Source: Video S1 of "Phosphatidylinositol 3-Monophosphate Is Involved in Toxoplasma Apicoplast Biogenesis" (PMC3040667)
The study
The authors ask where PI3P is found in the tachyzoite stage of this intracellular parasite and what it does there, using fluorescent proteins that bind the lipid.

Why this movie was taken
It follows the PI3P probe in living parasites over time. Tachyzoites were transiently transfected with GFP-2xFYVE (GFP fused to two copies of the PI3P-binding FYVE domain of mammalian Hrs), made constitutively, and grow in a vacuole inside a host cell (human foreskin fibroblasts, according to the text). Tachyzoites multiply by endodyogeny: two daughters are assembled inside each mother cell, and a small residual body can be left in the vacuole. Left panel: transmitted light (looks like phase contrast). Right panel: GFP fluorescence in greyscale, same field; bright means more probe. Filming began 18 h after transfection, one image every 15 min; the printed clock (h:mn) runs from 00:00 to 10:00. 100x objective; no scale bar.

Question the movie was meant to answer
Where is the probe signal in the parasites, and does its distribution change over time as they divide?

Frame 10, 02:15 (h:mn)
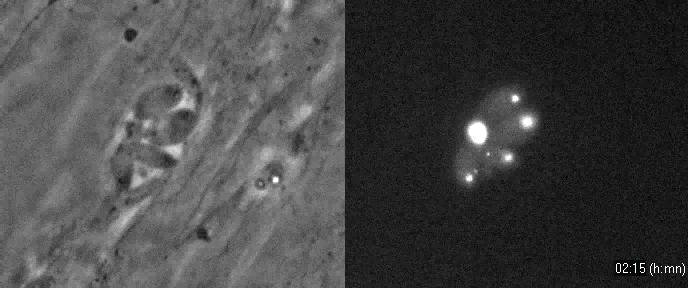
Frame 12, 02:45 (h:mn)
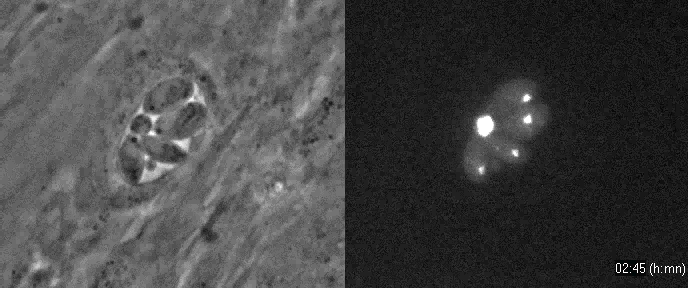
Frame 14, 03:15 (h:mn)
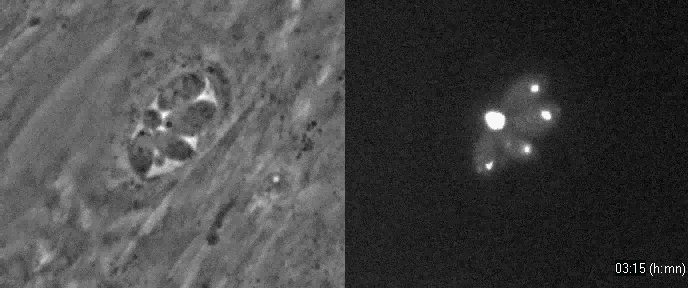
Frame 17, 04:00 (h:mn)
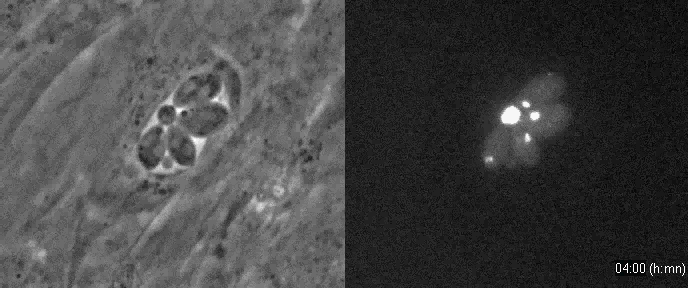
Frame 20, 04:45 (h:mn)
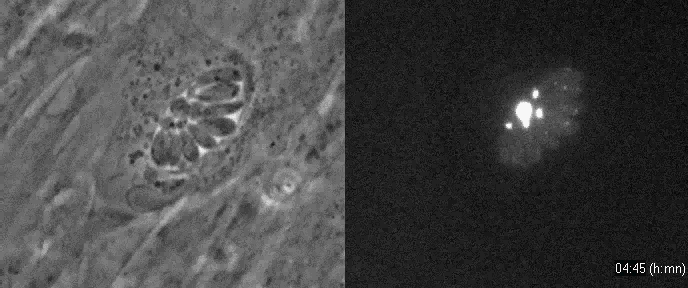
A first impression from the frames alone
Relocation of the PI3P compartment is fast and staggered, while daughter emergence is nearly synchronous. Seen: the lower right mother's spot moves first (by 03:45), the two upper ones next (by 04:00), and the lower left one only between 04:15 and 04:29, as daughters become visible. Each crossing fits within one 15 min interval. In at least two mothers a dark granule stays on the inner side throughout. Inference: the compartment moves inside a stationary cell, and the move is not locked to one visible stage of budding. A sudden passage past the nucleus or between growing daughters, or active transport, would fit better than slow steady displacement. The stagger could also mean the siblings differ slightly in division stage.

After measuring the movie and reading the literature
Sibling parasites move a lipid compartment at different times
In one vacuole, the bright lipid-probe spot of each of four sibling Toxoplasma parasites crossed to the inner end of the cell within a single 15-minute interval, but the four did not do so together, and three crossed before any split between daughters was visible.

What cannot be decided comes first: a 15 min film of one vacuole, without markers of the daughter buds, cannot show how the spot moves or what moves it.

What is seen is clear. In 4 of 4 mothers the bright PI3P-probe spot stays far from the residual body until it jumps inward by 19-35 px in one interval, against earlier steps of about 12 px at most. The jumps fall in three intervals: lower right first, the two upper mothers next, lower left last, 30-60 min after the first. Residual body size and cytosol level are steady, so this is not focus or exposure.

In 3 of 4 mothers the jump precedes any visible cleft between daughters. At frame 17 no cleft is seen; at frame 18 the upper left has one and the lower right a small one; by frame 19 all four appear split, the lower left less certainly. Sampling allows leads of 15-46 min (lower right), 15-44 (upper right), 0-30 (upper left) and -14 to +14 (lower left). These ranges almost touch, so the claim that the move is not locked to budding is only barely supported. The last mother to jump is also among the last to split, as a small difference in division stage would give.

Several measurements went against the stronger reading. The dark granule is a usable marker against cell flipping in one mother, not two, and it shifts outward right after. The spots dim beyond control near the crossing in only 2 of 4 mothers, and a brief local focal shift could do that, so a loosening compartment is possible but unproven. The jump distance, about 3 micrometres by inference, in at most 15 min fits transport, displacement by buds, or dispersal and re-gathering. The second movie repeats the collection in the residual body, but its vacuoles rotate and stagger could not be counted.

The paper reports the main event, a discrete step tied to daughter separation, in all dividing transfected parasites. Figures 1, 2 and 5 were examined; Figure S1, which shows this movie, could not be opened. Small sibling asynchrony is known, and so is F-actin transport of another cargo to the residual body. What is left is a modest timing detail from four cells, possibly widened by probe toxicity, since constitutive stable lines could not be kept. Imaging every 10-30 s with inner membrane complex and nuclear markers, low probe level and actin perturbation would decide.

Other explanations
None of 1-3 is tested; they overlap.
1. Displacement by growing buds with a late slip past nucleus or through the basal opening (about 35%). For: timing near emergence. Against: no steady inward drift in frames 10-15, but 15 min sampling cannot exclude it.
2. Actin or myosin transport (about 25%). For: F-actin carries vesicles between parasite posterior and residual body. Against: nothing in this movie tests it.
3. Dispersal and re-gathering, or new probe recruitment at the basal end (about 25%). For: dips beyond control in 2 of 4; weak second spot in LR at frame 16; vesicle clusters in immuno-EM. Against: no dip in UR, marginal in LL; saturation; a local focal shift gives the same dip.
4. Whole-cell flip (under 5%). Against: continuous outlines; UR granule stays inner across the jump; LL untested by granule.
5. Drift, global focus, frame order, misassignment (under 3%): checks.
6. Probe stress adding to the stagger (about 25% as contributor): the paper could not keep stable constitutive lines. No unstressed control movie.

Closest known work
PMC3040667 (source, opened passages and figures 1, 2, 5): nearest. Same relocation, called discrete and tied to daughter separation. Left as new: sibling order in one vacuole, and the jump one or more frames before a visible cleft in 3 of 4.
PMC5477499 (opened passages): siblings usually divide synchronously, wild-type ME49 asynchronous in about 15% of vacuoles; so small sibling differences are expected. Not about PI3P.
PMC6744512 (opened passages): F-actin moves micronemes to and from the residual body. Other cargo.
PMC4134349 (opened passages): elongation then emergence about 180-210 min after initiation; unsegregated material sloughed into the residual body. No PI3P.
PMC9624415, PMC10653800, PMC8406264 (opened passages): PI3P probe with VPS15, apicoplast inheritance, organelle review; no PI3P relocation timing found.

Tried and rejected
Global focus, exposure, drift, repeated frames: rejected. General signal dip during crossing: my first version said three of four; with the control it is two clear, one marginal, one absent. Granule inner 'throughout' in two mothers: rejected. A 45 min stagger: corrected to 30-60 min. Strong independence from budding: narrowed, because allowed leads nearly touch. Speed as evidence of transport: rejected. Counting stagger in S2: tried twice, not possible. Automatic tracking before frame 10: failed for two spots. Opening Figure S1: not available.

